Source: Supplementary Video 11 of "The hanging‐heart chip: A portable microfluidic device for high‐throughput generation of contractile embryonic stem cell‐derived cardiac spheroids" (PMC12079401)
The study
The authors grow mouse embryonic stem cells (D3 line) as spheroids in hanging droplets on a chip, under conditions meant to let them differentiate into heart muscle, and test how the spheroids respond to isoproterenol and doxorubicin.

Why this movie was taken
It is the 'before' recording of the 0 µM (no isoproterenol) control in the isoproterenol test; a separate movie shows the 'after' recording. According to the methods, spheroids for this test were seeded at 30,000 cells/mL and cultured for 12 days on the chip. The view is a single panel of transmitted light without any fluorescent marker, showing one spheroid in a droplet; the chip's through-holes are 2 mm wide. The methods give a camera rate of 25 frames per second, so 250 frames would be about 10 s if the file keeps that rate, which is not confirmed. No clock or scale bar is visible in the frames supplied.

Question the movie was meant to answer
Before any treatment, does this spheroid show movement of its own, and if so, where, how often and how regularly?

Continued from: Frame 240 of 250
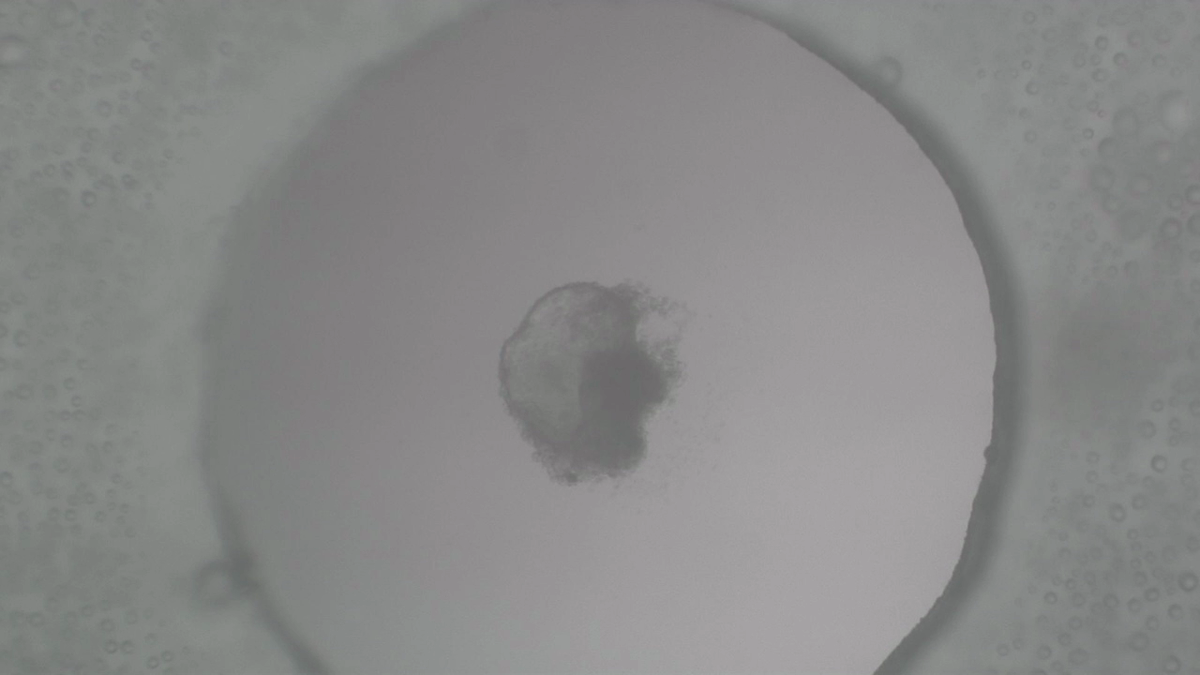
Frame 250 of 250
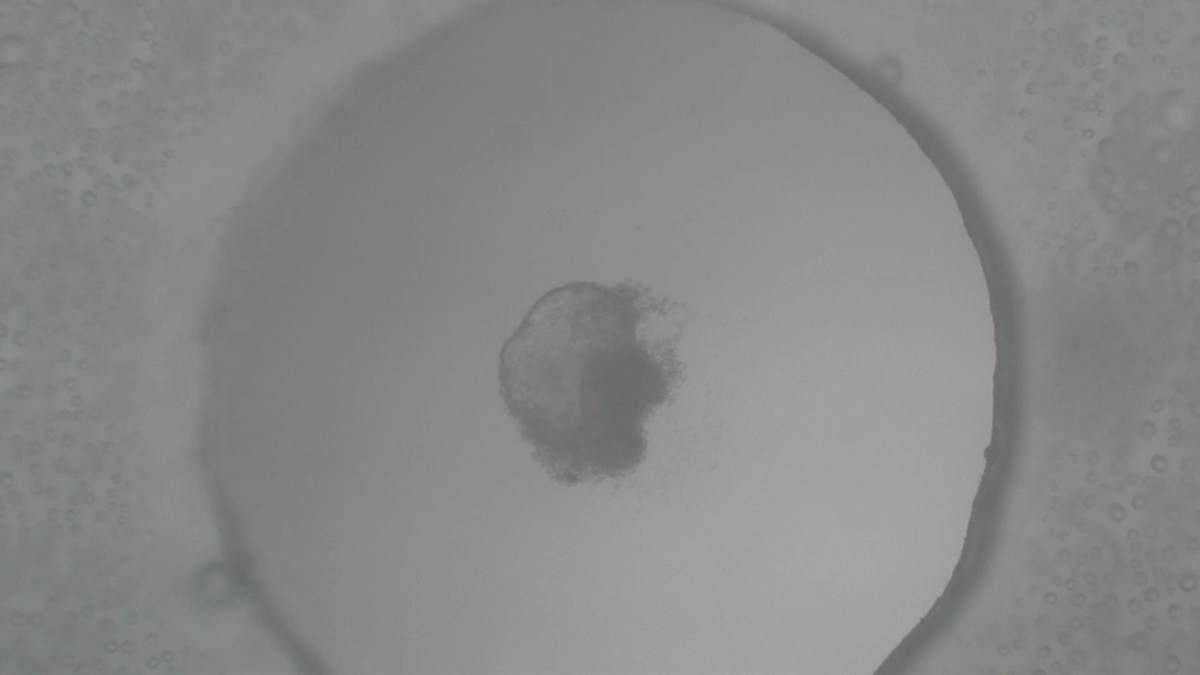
The patch finishes relaxing from the beat at frame 239 and rests until the recording ends, with the shoulder and cyst roof back at their relaxed positions by about frame 243. Eleven frames after that peak no new contraction has begun, which fits the rhythm: at the earlier spacing the next beat would be due near frame 259.

The spheroid therefore ends as it began, in mid-cycle and beating on its own. Across the movie its rate does not run down and its strokes do not shrink steadily, so ten seconds of work, if 25 frames per second holds, neither tires the patch nor depletes its calcium stores in any visible way. Without isoproterenol this is its intrinsic baseline. In mouse stem cell pacemaker cells, agents that raise cyclic AMP quicken the rhythm (PMC5744947), and this movie supplies the unstimulated rate against which such a change could be judged. It does not identify the cells: their cardiac nature is inferred from the speed and regularity of the contraction.

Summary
This day-12 mouse embryonic stem cell spheroid beats on its own throughout the recording, with strokes so small that they are easily missed by eye. It joins a translucent, thin-walled dome, probably a fluid-filled cyst, to a dense mass with a ragged edge and loose cells. Thirteen contractions peak near frames 2, 22, 42, 61, 81, 101, 120, 140, 160, 180, 200, 219 and 239. In each, the shoulder where the cyst roof meets the dense mass is drawn about 2 µm toward that mass (if the well is 2 mm wide), the opposite margin moves inward about a third as far, and both recoil. Shortening takes one to two frames and recoil about five.

Speed, recoil and regularity fit a coupled patch of cardiomyocytes, in which pacemaker-like cells depolarise, calcium drives sarcomere shortening and gap junctions spread the excitation. The movie reports only the mechanical result. Separately, between frames 165 and 171 the whole spheroid and its loose cells shift by about a micrometre, probably a sway in the droplet, and the beat continues on time.

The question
Yes, the spheroid moves by itself before treatment. Where: the largest motion is at the shoulder between cyst roof and dense mass, so the contracting cells probably lie near the upper border of the dense mass. How often: every 19.75 frames on average, which is 0.79 s, 1.27 per second or about 76 per minute at an unconfirmed 25 frames per second. How regularly: all twelve intervals are 19 or 20 frames, so any variation is within the one-frame resolution, and no beat is dropped. The well edge does not move with the beat, and the shading over the medium pulses at a different period, about 22 frames, so neither camera shake nor lighting explains it. The supplied kymograph crosses empty medium and could not show the beat. In the separate 'after' recording of this control the average interval is the same, 19.75 frames, as expected when no drug is given. Electrical and calcium activity, and the identity of the cells, remain open.

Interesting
1. The rhythm is very regular for such a mixed tissue. This suggests one dominant pacemaker site, and I am moderately sure of that. The rate is somewhat above the roughly 50 per minute reported for other wild-type mouse embryoid bodies on days 11 to 12 at room temperature (PMC5744947), though temperature could account for the difference. Fast calcium or voltage imaging would show where each beat starts, and blocking HCN channels would test how much the funny current sets the rate.

2. The far cyst wall moves outward by about half a micrometre as the shoulder is pulled in. The patch may be squeezing the cyst fluid, or the whole cyst may be nudged sideways; I cannot tell which. Faster, higher-magnification imaging of the whole wall, or puncturing the cyst, would separate them.

3. The spheroid has separated into a cyst and a dense mass with loose cells beside it. In other embryoid bodies the lumen opens as inner cells that do not touch basement membrane die (PMC4048262), and fluid pumping may enlarge it. The loose cells could reflect local death, poor oxygen supply or handling, and I have low confidence in the cause. Endoderm, cardiac troponin T and cleaved caspase-3 staining, with imaging before day 12, would help.

